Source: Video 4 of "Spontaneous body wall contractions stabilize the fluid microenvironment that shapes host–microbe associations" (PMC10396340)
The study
The authors film the spontaneous whole-body contractions of Hydra, measure and model the fluid around the animal, and ask how these contractions relate to the bacteria living on the glycocalyx, the mucus-like layer on the outside of the body wall.

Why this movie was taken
It is a close view of the bacteria on a living polyp during a full-body contraction cycle. The animal is Hydra vulgaris strain AEP, recolonized with its main bacterial colonizer, Curvibacter sp. AEP1.3, made fluorescent with a chromosomal sfGFP; no drug or light treatment is mentioned. Single greyscale panel: white signal on the surface is the labelled bacteria. The caption says the structures filmed are tentacles; a companion movie shows the body column. The clock printed at top left reads 0 sec in the first frame and 185 sec in the last. About half of the frames are duplicates. No scale bar is visible in the frames supplied.

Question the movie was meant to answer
What happens to the labelled bacteria on the tentacle surface while the polyp goes through a contraction cycle?

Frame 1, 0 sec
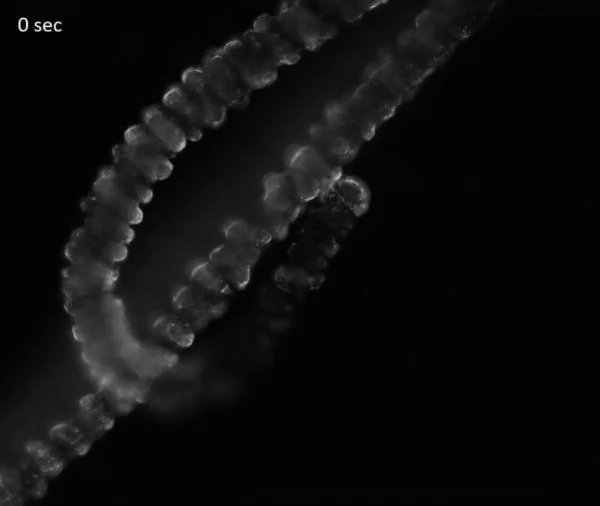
Several Hydra tentacles fill the field. Each is a hollow tube of two epithelial layers around an extension of the gut cavity, with a thin matrix between them. In Hydra generally, the outer epitheliomuscular cells carry lengthwise contractile fibres that shorten the tube, the inner cells carry circular ones that help lengthen it, and a nerve net triggers the spontaneous contractions. The outer cells also secrete the glycocalyx, where Curvibacter lives, so the bacteria sit between a moving epithelium and the surrounding water. The experiment asks whether a contraction cycle sheds, mixes or rearranges them, or whether they ride along with the surface.

At the start, the tentacles are long and knobbly. The bulges are probably battery cells, the large outer cells packed with stinging cells. Curvibacter outlines many of them as bright rims and caps, with finer specks elsewhere, while the water shows no obvious cloud of labelled cells. Colonization looks patchy, although bulge edges seen side-on also stack more signal along the line of sight, and the diffuse glow within the tentacles is probably out-of-focus bacteria or tissue autofluorescence. One frame cannot place the polyp in its contraction cycle, but it gives the starting pattern of bacteria to follow.

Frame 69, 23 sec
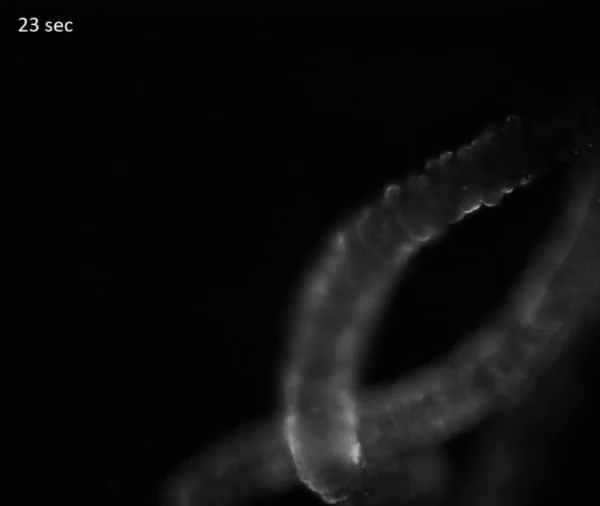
The tentacles probably begin to shorten here, as the outer epithelial cells pull their lengthwise fibres tight. For about 12 seconds they mostly bend and drift, keeping their knobbly form with bacterial caps on individual bulges. From about 16 seconds they move much faster. The straight tentacle, whose outer end had run out of the field, draws back past the curved one until its blunt tip comes into view at 20 to 21 seconds. It loses a large part of its reach within about 3 seconds, and its bulges look more closely packed at 22 seconds. A shift of the whole view adds to this motion, but the tip also slides relative to the curved tentacle, so retraction is the likelier main cause. The curved tentacle turns broader, as a tube of roughly constant volume would when it shortens, although its smooth outline is mostly defocus.

Curvibacter still rims the scallops of both tentacles and brightens the rounded bend, so at least part of the community rides with the surface. No plume of shed bacteria appears, but dispersed single cells could be missed. The dimmer stretches have left the focal plane and cannot be read as loss.

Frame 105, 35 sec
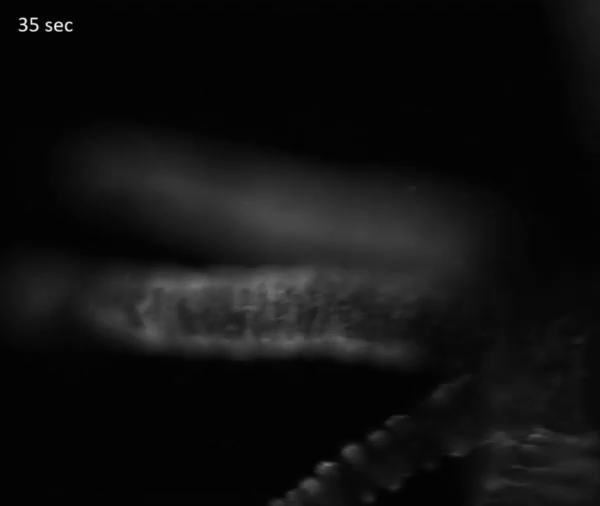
The polyp is probably contracting its body column and drawing the tentacle crown with it. Between 25 and 30 seconds the curved tentacle straightens and slides toward the side where the tentacles converge, and a defocused neighbour draws in beside it. Both have almost left the field by 34 seconds. Within a second the view is re-aimed and two tentacles return with the same sharp middle, blurred tip and blurred neighbour, so they are probably the same pair. They now meet a broader, ridged surface that may be the folded head or upper column. Lost framing and focus prevent measuring shortening.

Once sharp, the tentacle shows tightly packed scallops and creases across its width, as expected if lengthwise fibres press the battery cells together.

Curvibacter rims nearly every scallop and lines some creases, and the rims persist as the tentacle moves, so much of the community stays attached and is gathered or folded with the epithelium. A few specks in the water could be shed bacteria or debris, but no cloud appears. The dimmer signal at 35 seconds comes with motion streaks and defocus, so it does not show loss.

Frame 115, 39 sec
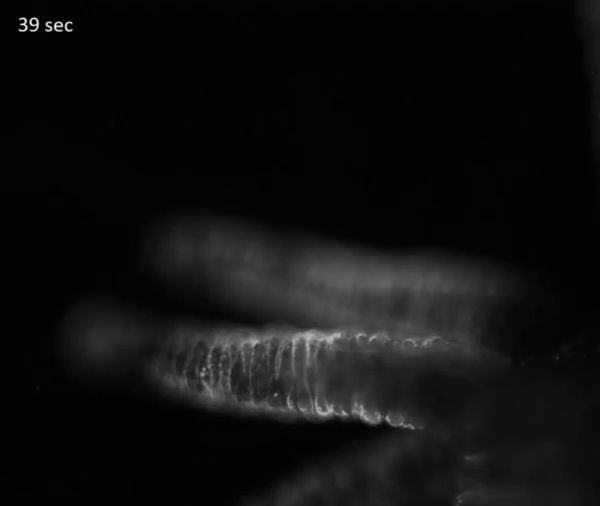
Two tentacles are probably still shortening, as their outer epithelial cells keep pulling on lengthwise fibres. The nearer tip draws in toward its base by roughly a tenth of the visible length between 36 and 39 seconds. At about 38 seconds a quick jolt carries both tentacles and the base region together, with the tips thrown farther than the bases, after a slower swing the other way. Because both tentacles jolt at once, it looks like a pulse of the whole crown or body column, although a nudge of the view cannot be excluded from one event. Tilt out of the focal plane could account for part of the shortening. The nearer tentacle is now a stout tube that narrows abruptly at the tip.

Curvibacter is now clearest in two arrangements: as a continuous scalloped rim at 37 to 38 seconds, then as beaded lines across the tentacle at 39 seconds. Focus has probably moved from mid-tube to the near wall, so these look like two views of one coat, gathered in the folds between compressed battery cells. The brightening therefore does not show growth or new attachment. No cloud of bacteria leaves the surface as it moves, although single cells could be missed.

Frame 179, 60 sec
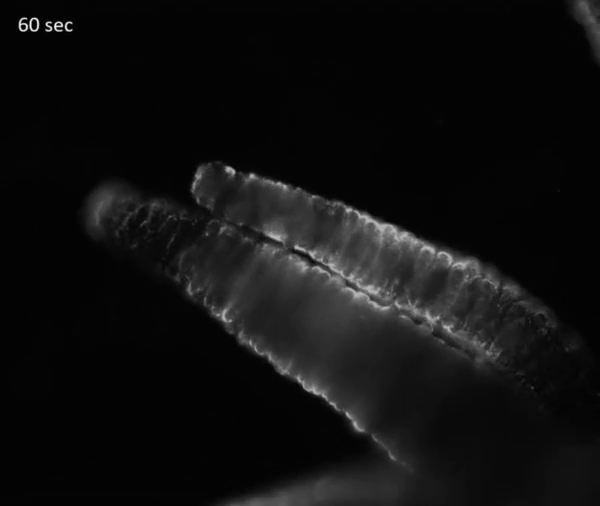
The polyp is probably in a contraction burst that ends in this interval. The crown jolts as a unit at about 41, 43, 46, 49 and 53 seconds, with both tentacles and their bases thrown the same way within a second, and drifts back slowly between jolts. The gaps lengthen from about 2.5 to 4 seconds, and no further jolt follows by 60 seconds. In Hydra generally, a contraction burst is a volley of such pulses (PMC8324302). A rhythm this regular would be unlikely from re-aiming, although no nerve or muscle signal is recorded.

The nearer tentacle is shortest at about 42 to 50 seconds. Between 53 and 60 seconds it lengthens by roughly an eighth with little change in width, as expected if the lengthwise fibres begin to relax while circular fibres and gut-fluid pressure restore length. It stays broad and closely scalloped, so recovery is only beginning.

Curvibacter keeps its coat through these jolts. The second tentacle shows cross-lines and specks until 57 seconds, then a scalloped rim and a lined tip by 60, supporting one coat seen at two depths. As the two tentacles come alongside, each keeps its own bacterial edge across a narrow gap. No shed cloud or obvious transfer appears, though single cells could escape notice.

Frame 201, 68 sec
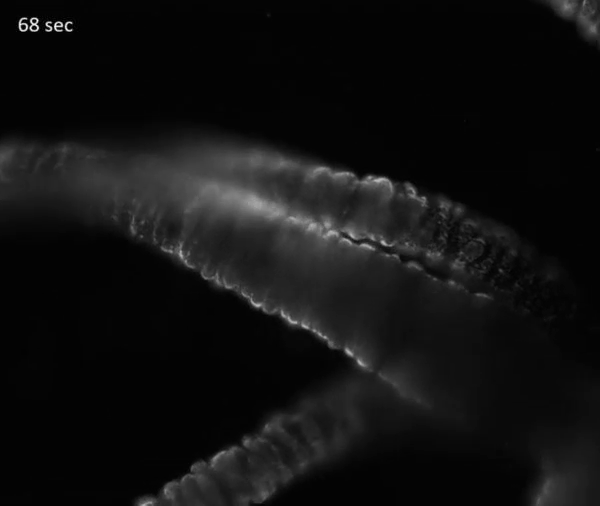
The nearer tentacle keeps lengthening, as expected if its lengthwise fibres are relaxing while circular fibres and gut-fluid pressure push it out. Its tip advances steadily until 67 seconds, making the visible tentacle roughly a sixth longer, and seems to leave the field by 68. The base shifts sideways much less than the tip advances, so drift alone cannot explain this, though flattening into the focal plane could contribute. Neighbouring tentacles also move into view, so the crown is probably shifting as well.

The second tentacle's outer part leaves focus and overlaps its neighbour, so the bright haze there is stacked light, not bacterial gathering. Nearer its base, the bulges look larger and rounder, perhaps because the battery cells are less compressed, although focus is changing too.

Curvibacter still rims both sides of the narrow gap. From 64 seconds, its specks form a network on the second tentacle, including a ring that persists to 68 seconds, probably around one battery cell. The coat thus appears to move with the epithelium, with no visible shed cloud.

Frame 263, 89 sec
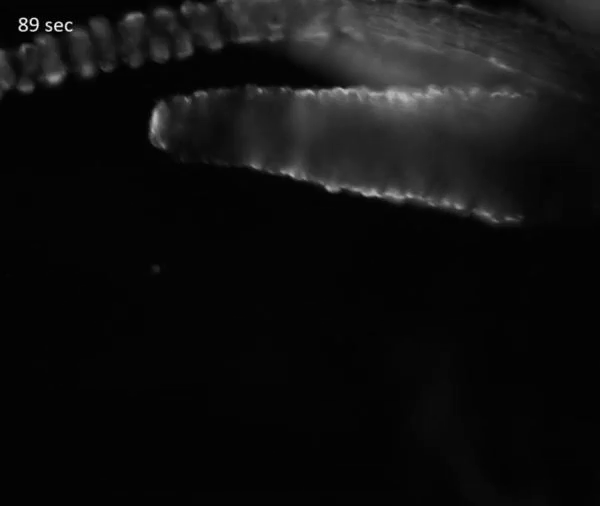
The nearer tentacle shortens again while at least one neighbour stays extended, so this is probably a local contraction. Its outer part still extends past the field at 75 seconds, but the blunt tip re-enters at about 78. From 80 to 89 seconds its visible length falls by roughly a fifth, with the tip moving inward relative to the base, as expected if its own lengthwise fibres pull. Its bulges become finer, as if battery cells were being pressed together. Tilt could contribute, and the crown swings with quick shifts of the whole view. A slender neighbour keeps widely spaced beads, with fine lengthwise lines near its base from 86 seconds, as a stretched tentacle might, while a stouter one lies behind it at 83 to 85 seconds. In Hydra generally, tentacles show contraction pulses distinct from whole-body bursts (PMC8324302), which would fit.

Curvibacter changes from separate caps and cross-lines to a finer, almost continuous rim with a bright tip cap. Folding could bring attached bacteria closer together, though focus and edge-on stacking also brighten these outlines, so this is not evidence of growth. One faint speck in the water could be a shed clump or debris; no cloud appears.

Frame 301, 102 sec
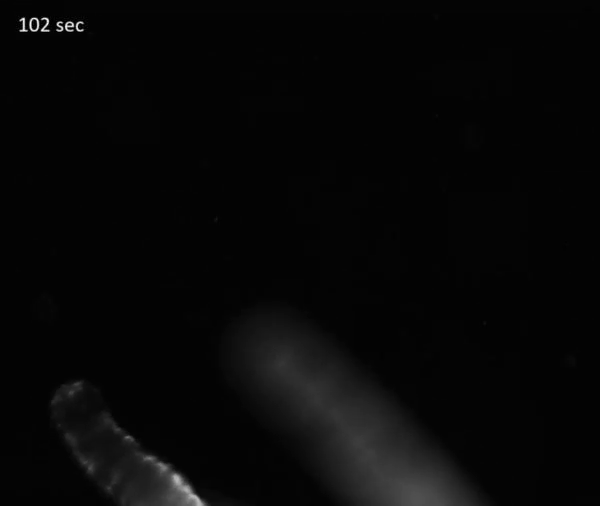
The polyp probably starts another contraction here. Until 96 seconds the stout tentacle turns beside its slender, beaded neighbour, and the speck in the water moves with them, so flow or a stage shift adds to the motion. At about 97 seconds the crown swings abruptly. The stout tentacle, slender neighbour and a third tentacle keep the same order, so the curved tentacle whose blunt tip now enters the field is probably that slender neighbour drawing in. Between 98 and 101 seconds its bulges pack about a fifth closer together, as expected if lengthwise fibres shorten the tube, though tilt could contribute. By 102 seconds the crown has sunk almost out of the field, and the sharp and defocused tips have moved by different amounts, which a stage shift alone cannot produce.

Curvibacter forms crescents around individual bulges on the stout tentacle at 91 to 95 seconds, fitting a coat draped over battery cells and their creases. It still caps the curved tentacle's tip and lines its sides at 102 seconds, with a much brighter coat beginning behind a dim outer part. The mostly empty field reflects tentacles leaving it, not bacterial loss; the water holds only faint specks, with no shed cloud.

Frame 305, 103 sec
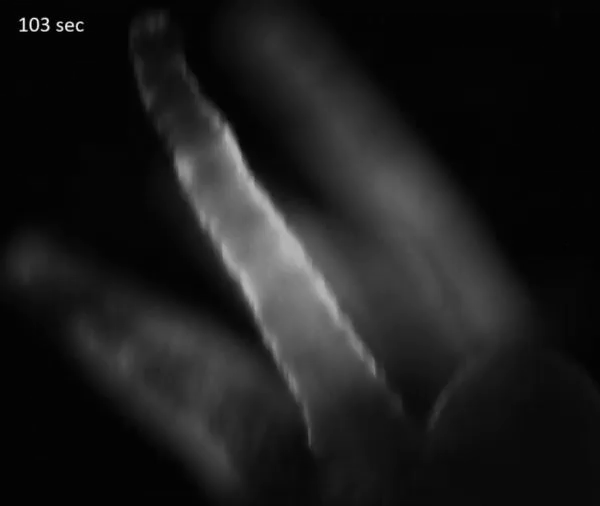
The polyp's crown probably pulled inward, taking both tentacles out of the field. The view was then most likely re-aimed, because a moment with no tissue separates the two frames and the crown reappears within about a second. The sharp tentacle keeps the same dim tip and bright shoulder, so it is probably the one seen at 102 seconds, the formerly slender neighbour. Its tip now lies at a different distance from that of its defocused neighbour, which a stage shift alone cannot produce, so the tentacles are also moving relative to each other. It now widens steadily toward its base and its beads have given way to a nearly smooth flank, as expected of a contracted tentacle. Motion streaks also smooth the outline, and its base was cut off at 102 seconds, so its length change cannot be judged.

The tentacles converge on a dim, rounded surface, probably the head. Curvibacter still lines both flanks almost to the base, so the coat has survived these movements. The rim fades near the head, from sparser colonization or lost focus. The glow inside is mostly out-of-focus light, and no shed cloud appears.

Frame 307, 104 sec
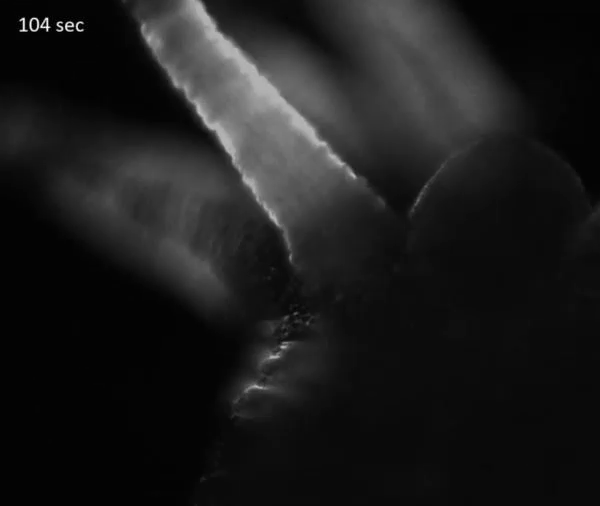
The polyp's upper body comes into view with its surface deeply folded, as expected if outer epithelial cells are holding their lengthwise fibres contracted. Tentacle bases and the dome, probably the mouth cone or another tentacle's base, travel together by a large distance, so most of the motion is re-aiming or a whole-body shift. The two tentacles on one side also splay outward by roughly ten degrees. The sharp one shortens between its bright shoulder and base by about a tenth, though tilt could explain that.

Curvibacter now lines transverse creases below the tentacle and forms a speckled mesh at the junction, probably outlining single cells. The scalloped coat stays on both flanks, and no shed cloud appears.

The rim still weakens at the tentacle base, while the in-focus dome carries only a thin, beaded rim. That favours sparser colonization over lost focus, with dense coating perhaps following the battery cells and folds.

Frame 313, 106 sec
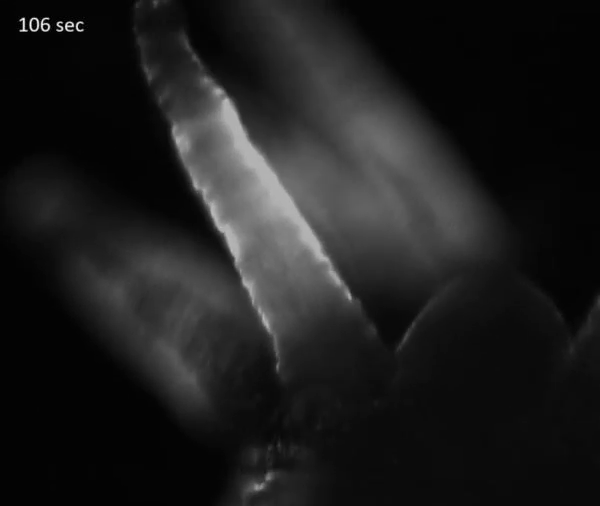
The sharp tentacle swings back toward the dome by roughly ten degrees, undoing the outward splay seen at 104 seconds. A quick splay followed by a slow, steady return fits a contraction pulse and then partial relaxation of the lengthwise fibres, although slight body rotation could contribute. The blurred neighbour turns the same way, so the return involves more than one tentacle. The stretch from base to bright shoulder stays nearly the same length and narrows only slightly, giving no clear sign of further contraction. From about 105 to 106 seconds, the whole crown shifts quickly toward the body column, which could be column shortening or re-aiming.

Curvibacter keeps its scalloped rim, and its coverage boundaries travel with the tissue. Along the dome-side flank, the bright rim ends at about the same place near the base despite this motion, as patchy colonization would, although the focal plane could also set this limit. Beyond the shoulder, the slimmer outer tentacle carries a thinner, beaded rim. The mesh below the tentacle is streaked by motion, so its fading is not loss, and no shed cloud appears.

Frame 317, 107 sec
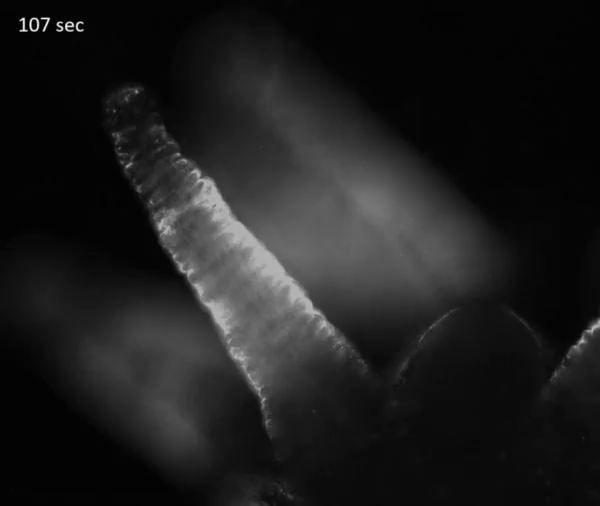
The sharp tentacle swings away from the dome again by nearly ten degrees, mostly in one quick step, repeating the pattern of fast splay and slow return. The body's lengthwise fibres are probably contracting in pulses, which would jerk the crown each time. The stretch from shoulder to base becomes roughly 8% shorter and 10% wider, as expected if lengthwise fibres shorten a fluid-filled tube, but tilt and a large focus change could mimic this. The outer part, now visible to its blunt tip, keeps its length, so any contraction is slight and uneven.

Curvibacter marks closely spaced transverse folds on this tentacle, after briefly showing similar lines on the blurred neighbour. They appear as the focal plane sweeps through each surface, so they reveal an existing coat in the creases, not new growth.

The dome-side rim now reaches closer to the base than at 106 seconds, so its earlier end there was at least partly set by focus. Signal still drops sharply beyond the shoulder at both depths, which supports uneven colonization. No shed cloud appears.

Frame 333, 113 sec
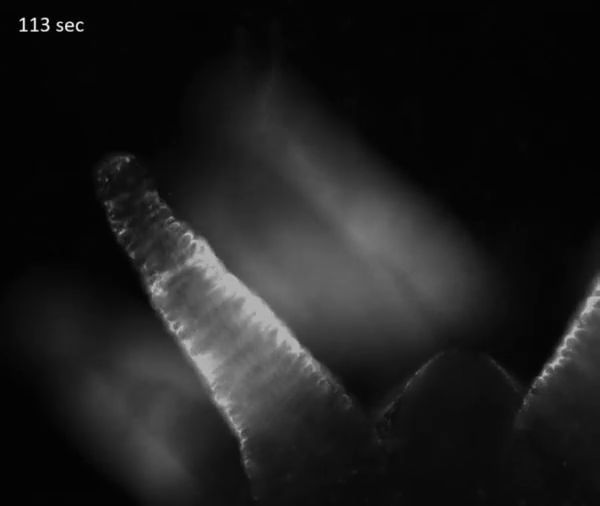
The polyp is probably in a contraction burst, with quick pulses separated by slower partial relaxation. The sharp tentacle swings toward the dome and extends slightly until 109 seconds, flicks back by 110, repeats the slow swing until 112 and flicks again by 113, about 3 seconds after the first. Each flick takes less than a second, covers seven to nine degrees and shortens the shoulder-to-base stretch by roughly 6 to 8%, only part of which it had regained, leaving it about 7% shorter overall, though tilt could contribute. Meanwhile the crown sinks toward the body column, fastest during the flicks, so the pulses reach the head as well as the tentacles. In Hydra generally, a contraction burst is a volley of nerve-driven pulses matched by activity in the outer epitheliomuscular cells (PMC8324302), which would fit.

Curvibacter keeps its sharp boundary at the shoulder, including the clump on the outer flank, through both flicks. The coat thus rides with the epithelium even during the fastest movements, and no shed cloud appears.

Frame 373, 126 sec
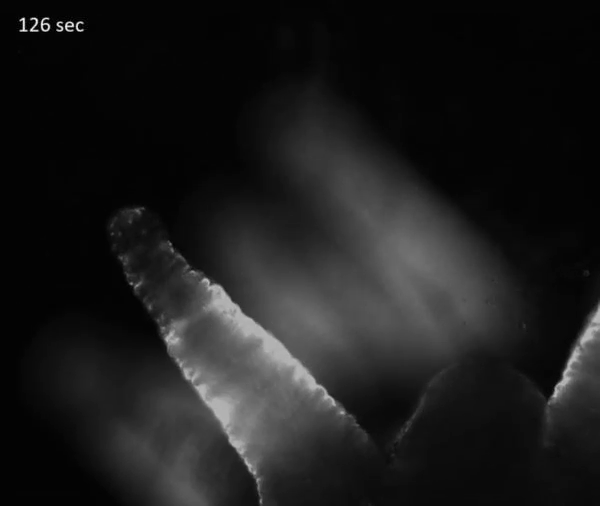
The polyp is still in its contraction burst, judging by four more pulses. The sharp tentacle flicks away from the dome at about 116, 119, 122 and 126 seconds. Each flick covers eight to nine degrees in about a second and shortens the shoulder-to-base stretch by roughly 6%, and between flicks the tentacle swings slowly back and regains most of that length. The gaps stay near 3 seconds and then lengthen to about 4, as if the pacemaker were slowing. Over the interval the stretch ends only about 4% shorter, so the pulses now maintain the contracted state more than deepen it. The outer part keeps its length, so the pull is mostly near the base, though tilt could contribute. The crown settles a little further toward the column. A sideways jump of the whole view at 114 seconds is probably re-aiming, because it leaves the tentacle's bend unchanged.

Curvibacter keeps its shoulder boundary, outer-flank clump and tip speckles through all four flicks. The cross-lines fade as focus moves from wall to mid-tube, so this is not loss. Faint specks above the dome barely move while the tentacle swings, suggesting debris or stray clumps; no shed cloud appears.

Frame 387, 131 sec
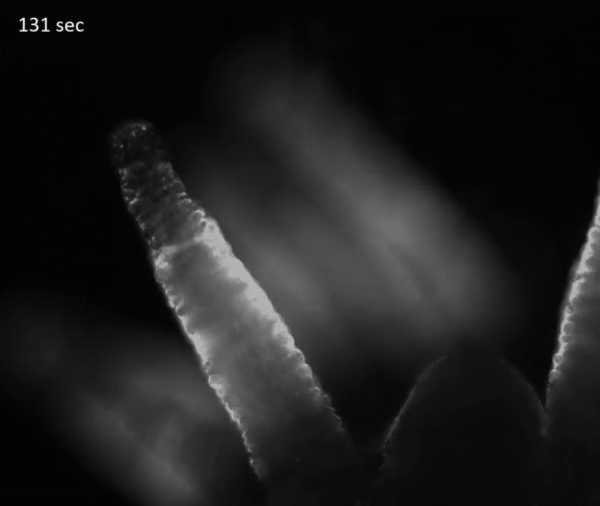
The polyp's crown is probably relaxing after the contraction pulses. The sharp tentacle lengthens steadily for five seconds without a flick: the stretch from base to shoulder grows by about a fifth and narrows by roughly a tenth, and the outer part lengthens less. It also rises about ten degrees toward the dome. Longer and thinner together fits a fluid-filled tube whose lengthwise fibres let go while circular fibres or gut pressure extend it, though tilt could add to the length change. The tentacle across the dome rises too, and blurred neighbours reach outward while the dome barely moves, so this is a coordinated crown movement rather than re-aiming. Whether the burst has ended or only paused is not yet clear.

Curvibacter keeps its shoulder boundary, outer-flank clump and tip speckles as the tentacle extends, so the coat stretches with the epithelium without visibly peeling. A crisper band across the shoulder is probably refocusing. No shed cloud appears, though single cells could be missed.

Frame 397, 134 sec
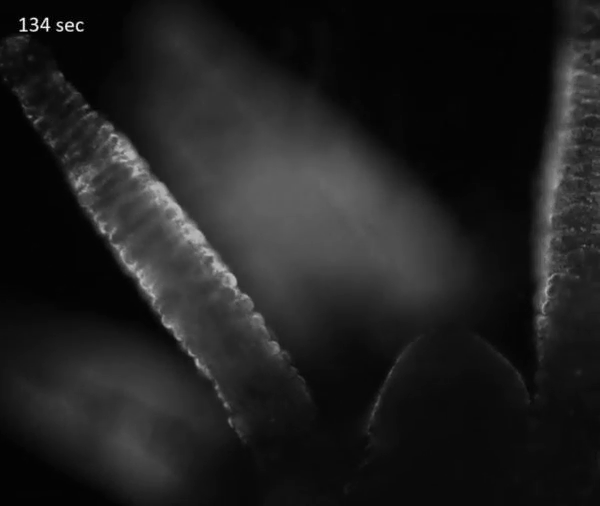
The polyp's crown keeps relaxing, more clearly than before. The sharp tentacle lengthens steadily for three more seconds with no flick: from base to shoulder it grows by roughly a quarter to a third and narrows by about 15%, while the outer part gains less. Tilt could add to this. It also splays about five degrees away from the dome, so outward swings need not mean a contraction pulse. The dome drifts outward with the crown, reversing the earlier stepwise pull; the column may be re-extending, or the polyp shifting. Eight seconds of smooth extension make it likelier that the burst has ended.

The dome-side bulges round up and separate, probably as battery cells decompress. Curvibacter's shoulder band breaks into clumps and cross-lines and its rim becomes more beaded, as expected if an attached coat spreads over unfolding epithelium, though refocusing contributes. Cross-lines on the tentacle across the dome mostly reflect a shifted focal plane. No shed cloud appears.

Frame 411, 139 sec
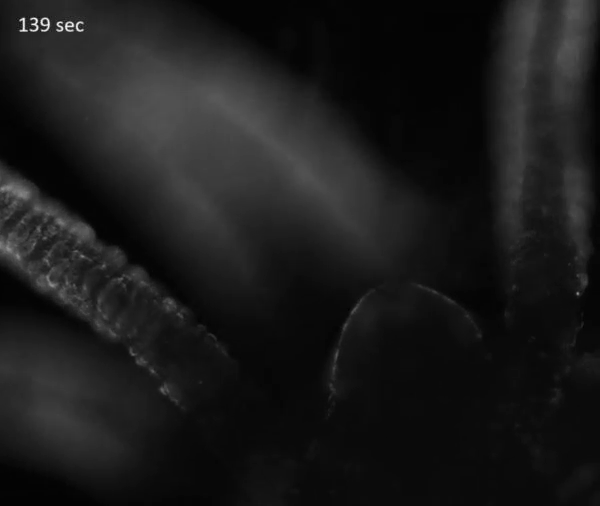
The polyp's crown keeps opening smoothly, with no inward flick. The sharp tentacle splays about fifteen degrees further from the dome, and its base and the dome drift outward together, slightly separating. The body column is probably re-extending as the head unfolds, though rotation or a shift of the polyp could contribute. The base-to-shoulder stretch grows only a little more before the shoulder leaves the field by about 137 seconds, so later length is unknown. Thirteen seconds without a flick further favours an ended burst.

Curvibacter's straight cross-lines give way to a mesh of curved outlines, including a ring probably around one battery cell. This fits closed creases opening into separate, rounded cells under an attached coat, but the focal plane also reaches the near wall, so the mesh is partly newly revealed. The tentacle across the dome, now visible on both sides, carries only scattered specks near its base, supporting sparser colonization there. The dome keeps its thin rim, and no shed cloud appears.

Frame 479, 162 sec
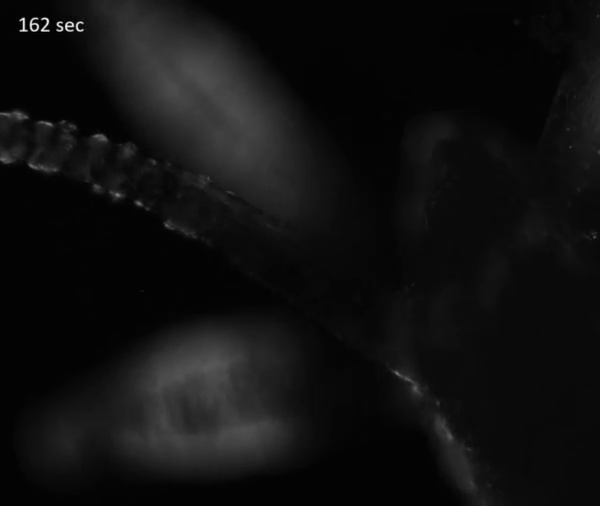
Neighbouring tentacles contract while the sharp one keeps relaxing, so the tentacles are now acting separately. The tentacle between it and the dome, still running out of the field at 144 seconds, shows a blunt end by 146 and becomes a short, stout blur. The lower neighbour goes from a long arch to a stout tube with a visible tip within about a second at 150, and stays short to 162 seconds. When briefly sharper at 152 seconds its surface shows cross-creases, which favours lengthwise fibres pulling, although swinging along the line of sight could exaggerate the change. In Hydra generally, tentacles show pulses distinct from whole-body bursts (PMC8324302).

The sharp tentacle does not follow. It becomes clearly thinner, mostly by 154 seconds, and its bulges separate, as expected if lengthwise fibres relax while circular fibres and gut pressure extend it. Part of the fast movement at 140 to 144 seconds is re-aiming.

Curvibacter's mesh opens into separated caps on ring-like bulges, as expected if battery cells are pulled apart and carry attached bacteria. From about 148 seconds, fine lengthwise lines appear near the base, replacing the cross-creases. They could be stretched cell borders or folds in the narrowed wall; their fading by 162 seconds is probably lost focus. The body flank keeps its bacterial rim, while the dome's rim blurs. No shed cloud appears.

